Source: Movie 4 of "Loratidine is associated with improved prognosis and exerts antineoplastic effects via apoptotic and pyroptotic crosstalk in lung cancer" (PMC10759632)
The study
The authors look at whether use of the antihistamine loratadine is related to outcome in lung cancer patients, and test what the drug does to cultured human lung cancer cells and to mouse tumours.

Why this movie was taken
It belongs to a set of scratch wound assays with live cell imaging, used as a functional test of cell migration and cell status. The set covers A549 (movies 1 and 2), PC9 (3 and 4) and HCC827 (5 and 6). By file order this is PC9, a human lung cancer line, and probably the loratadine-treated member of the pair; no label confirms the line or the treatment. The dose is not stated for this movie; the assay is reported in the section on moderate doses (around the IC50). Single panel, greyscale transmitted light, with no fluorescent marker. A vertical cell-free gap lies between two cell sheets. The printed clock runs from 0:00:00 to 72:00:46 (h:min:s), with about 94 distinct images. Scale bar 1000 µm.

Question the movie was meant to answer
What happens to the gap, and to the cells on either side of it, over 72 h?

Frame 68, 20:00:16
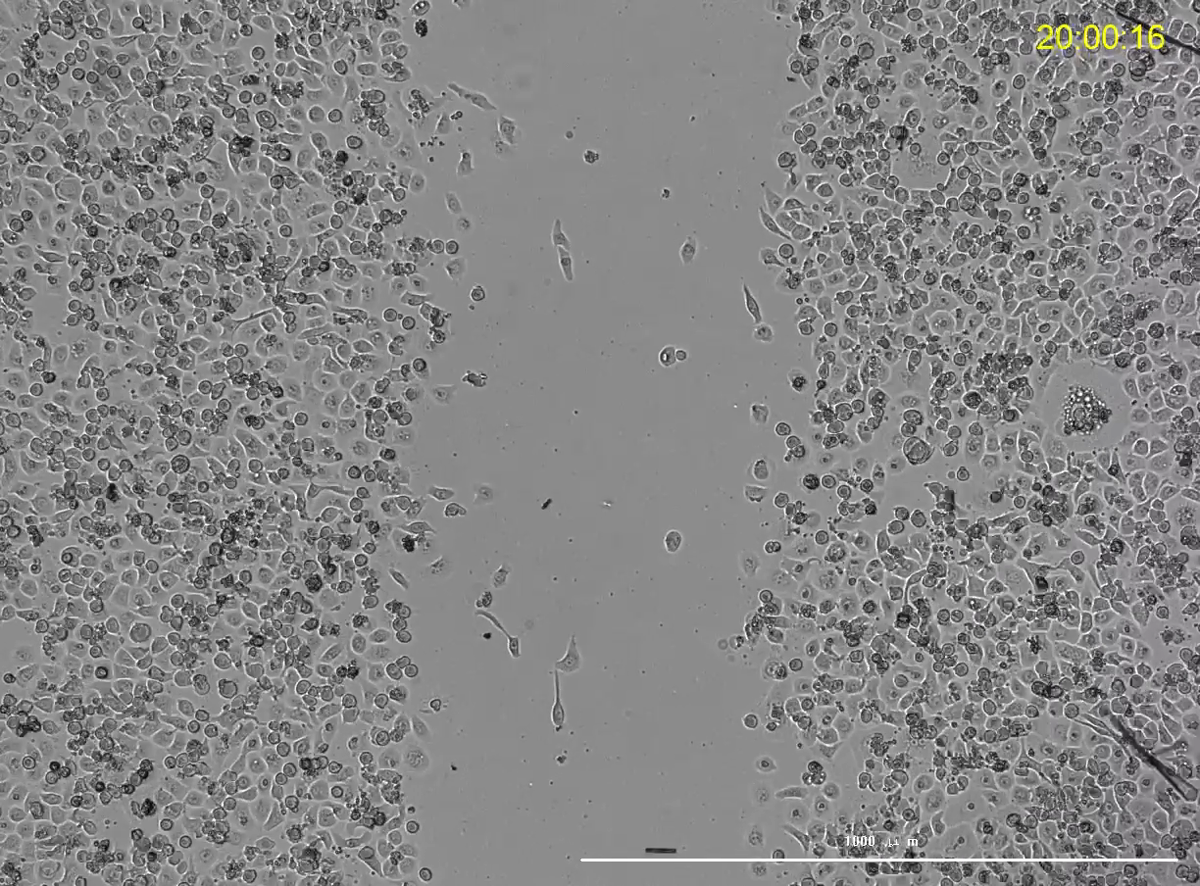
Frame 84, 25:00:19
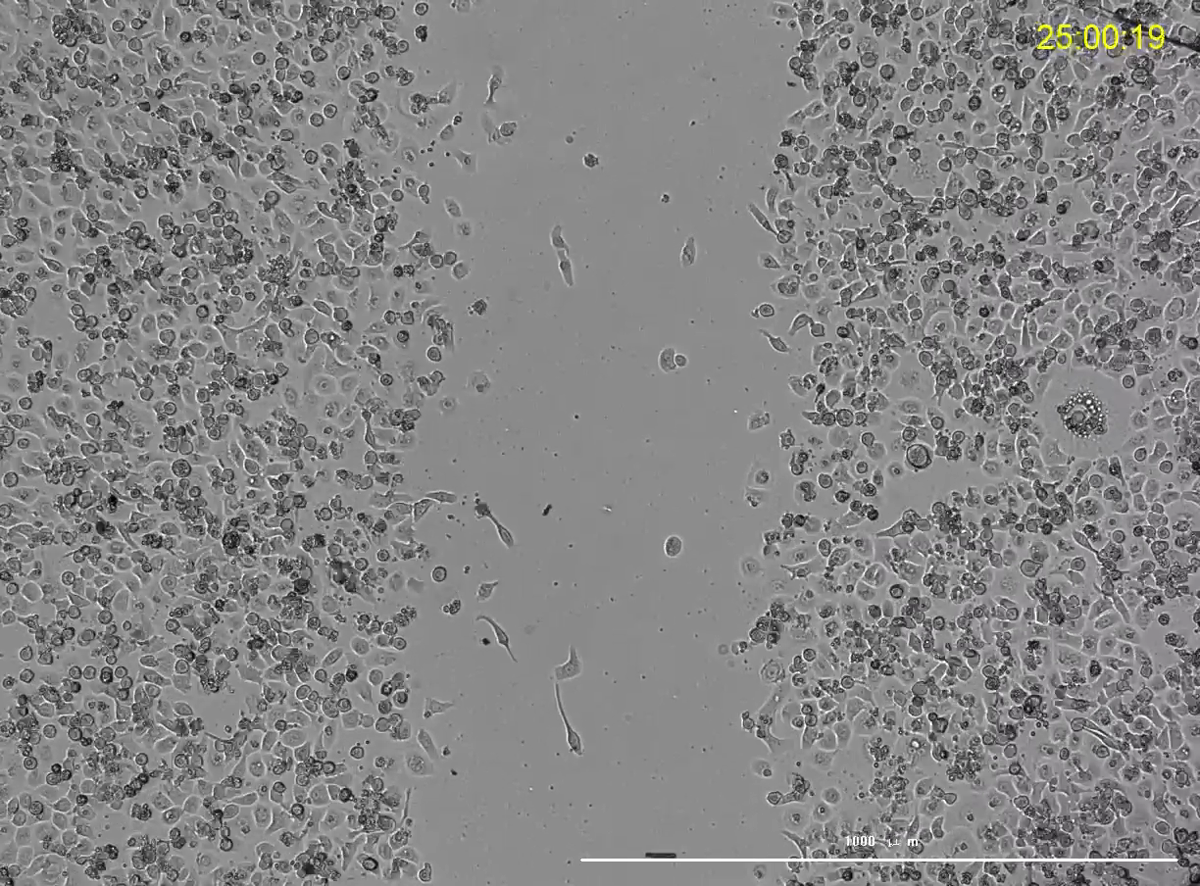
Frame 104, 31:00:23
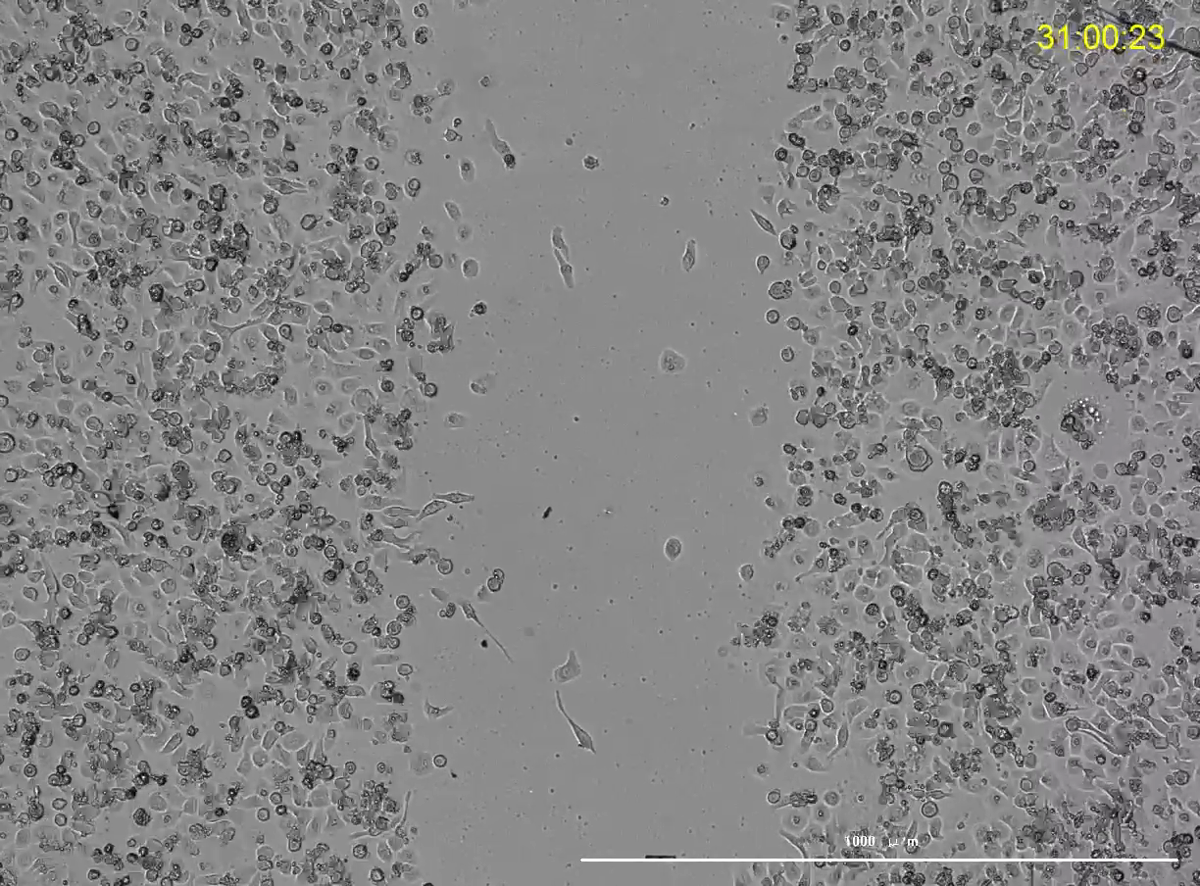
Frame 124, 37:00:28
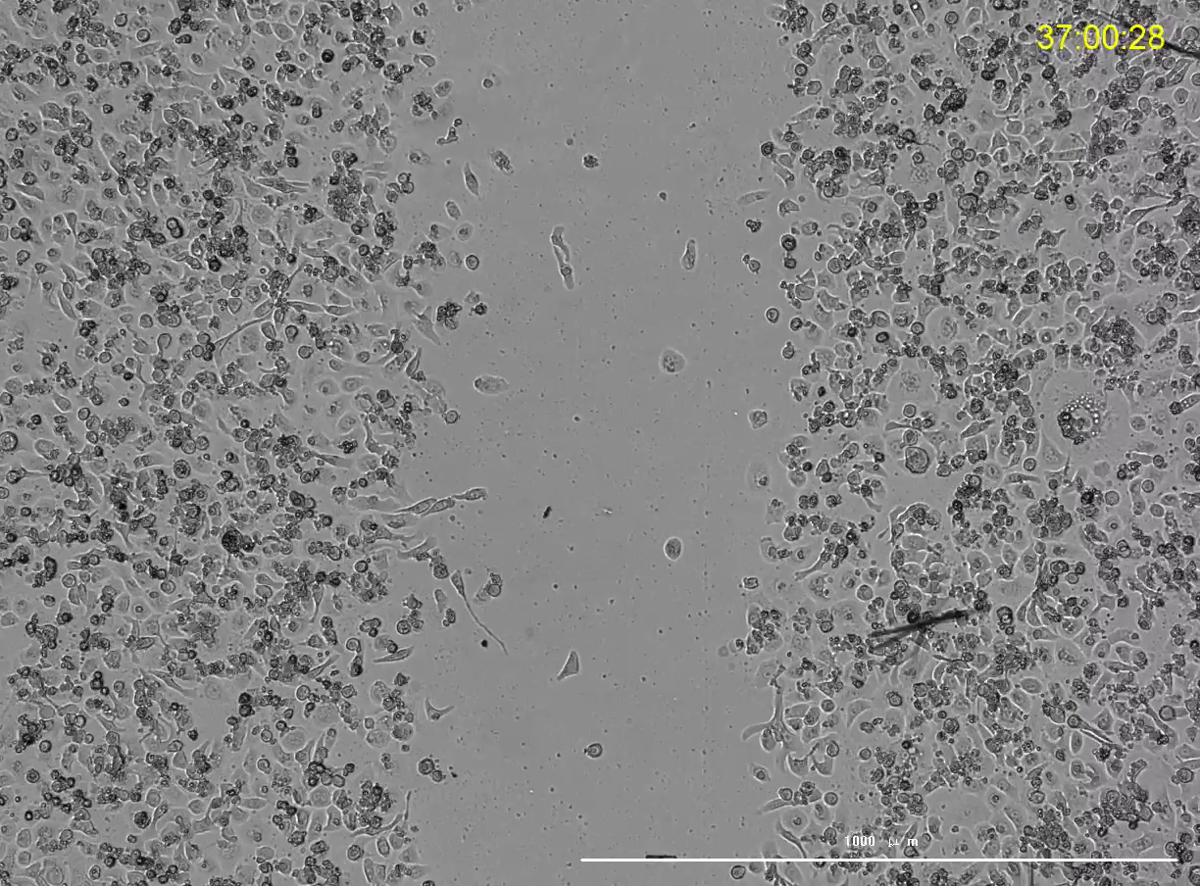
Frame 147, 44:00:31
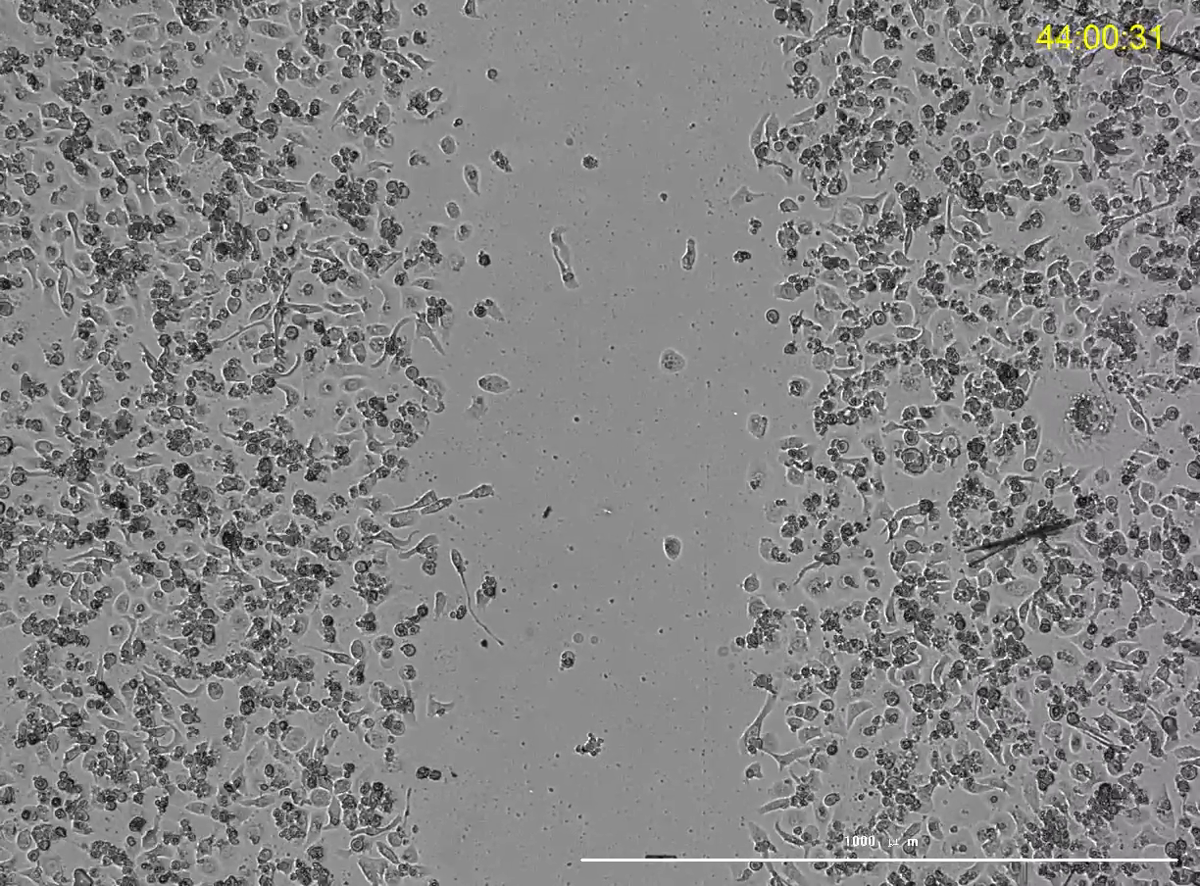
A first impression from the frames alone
Straight, needle-like crystals share the well with the dying cells. Seen: a dark bundle of straight needles lies at the lower outer corner at 18 h, turns at 20-22 h and is leaving the field by 24 h. A bundle enters at the lower edge at 35 h and is inside the right sheet by 37 h. A separate thin line at the upper corner stays from about 16-18 h to the end. Near 70-72 h the lodged bundle shows finer rays fanning out. Established: poorly soluble, weakly basic drugs can crystallise from medium. Inference: if this is precipitated loratadine, the dissolved dose would be below nominal and could fall over time, while crystals add a local source or a physical stress. According to the notes, similar needles lengthen in file 2, which also fails to close, and are not evident in the views checked of files 1, 3, 5 and 6. Fibres or contamination remain possible.

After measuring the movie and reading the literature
Needle crystals in two of three drug-treated wells
Dark needle crystals are seen in two of three loratadine-treated lung cancer wells and none of three controls, and in one of them they clearly grow during filming; they are probably drug that came out of solution, but nobody has identified them or shown that they affect the cells.

Needles are seen in two of three treated wells and none of three controls, one field per well. Their chemical identity and any effect on cells are untested and cannot be tested from these movies.

In the PC9 movie a bundle drifts and turns at the lower outer corner from about 17 h to 24 h. A bundle is at the lower edge at 35 h and in the right sheet from 37 h to the end. The upper-corner line is absent at 7 h and clear by 9 h, earlier than the first reader wrote. It then becomes thicker and gains a second needle. The width readings are uneven, and the line enters from the image edge, so growth here is likely rather than proven.

The partner A549 movie, file 2, is the clear case. It starts with a compact dark core and one short needle. Within 20 h a fan of straight needles grows out: reach goes from about 60 to about 270 µm and dark area from about 2,500 to 8,700 µm², with an unchanged core radius. Some reach readings dip when the mask breaks, but the images agree with the trend. Other needles appear later elsewhere. A textile fibre does not do this.

Fig. 2 labels these rows M-LOR. A long-line filter gives 41-79 with long needles and at most 16 in the 72 h controls. Files 5 and 6 give up to 21 and 27, and one unexplained value of 25 occurs in file 2 at the first frame, so only high values are informative. Treated HCC827 shows no needle at 20 h, when file 2 already does. That counts against a simple dose rule, since the HCC827 IC50 is the highest.

The best explanation is loratadine crystallising from medium. It is a weak base known to precipitate near neutral pH, and the IC50s are tens of micromolar. Methods give the dose series in µg/mL and the IC50 figure in µM, a 2.6-fold uncertainty. A medium salt seeded on debris, or an impurity, remains possible.

The reader's further idea, lower free drug and crystal stress, is only a physical inference. Cell rounding in the PC9 corner is visible by 4-8 h, before the first clear needle in view.

The text searched does not mention crystals, but Fig. 2F prints the growing fan. Glabridin needles that confuse a toxicity assay are already known. This is a new case of a known problem. Cell-free drug medium, Raman on the needles and LC-MS of the supernatant would decide.

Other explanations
1. Medium salt or other medium component, for instance after evaporation or on seeding debris (about 10%). For: growth on a core. Against: none seen in 72 h controls 1 and 3; one field each, so not excluded.
2. Drug impurity, metabolite or drug-protein crystal (about 7%). Same look; only chemistry can decide.
3. Fibre or debris (about 5%). Could explain the drifting bundle in the main movie alone. Against: outgrowth and branching in file 2.
4. Fungal or bacterial filaments (about 2%). Against: straight, rigid, no spread through the field in 72 h.
5. Focus or drift (about 1%) explains flicker and uneven readings, and perhaps part of the main-movie corner trend. Against for file 2: reach rises over fourfold with an unchanged core radius.

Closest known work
Nearest, PMC12143567 (opened at passages): glabridin in DMSO, once diluted, forms sharp needles that grow in size and number; free compound falls and toxicity is overstated. Same: growing needles of a poorly soluble compound in a cell-assay setting. Differs: other compound, chemistry measured.
PMC7355706 (opened at passages): loratadine precipitates after a shift to neutral pH in a gut simulator; no cells, no needle images.
PMC11819771 (opened at passages): loratadine in lung adenocarcinoma cells; search for crystal, precipit and solub returned nothing on drug precipitation.
PMC11262610 (abstract opening only): low water solubility of loratadine.
Left as new: probable loratadine needles growing in live lung cancer scratch wells, in this paper's own movies. Searches covered titles and abstracts only.

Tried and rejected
Fibre reading for file 2 (rejected by outgrowth). A first line filter gave no output and is not used. Spiky rounded floaters in file 6 considered as crystal balls; out-of-focus floaters are also in control 5, so not counted. Killing near needles was not measured: rounded cells fill both sheets and the bundle moves. Treatment specificity by count alone was rejected as too weak (2 of 3 against 0 of 3).

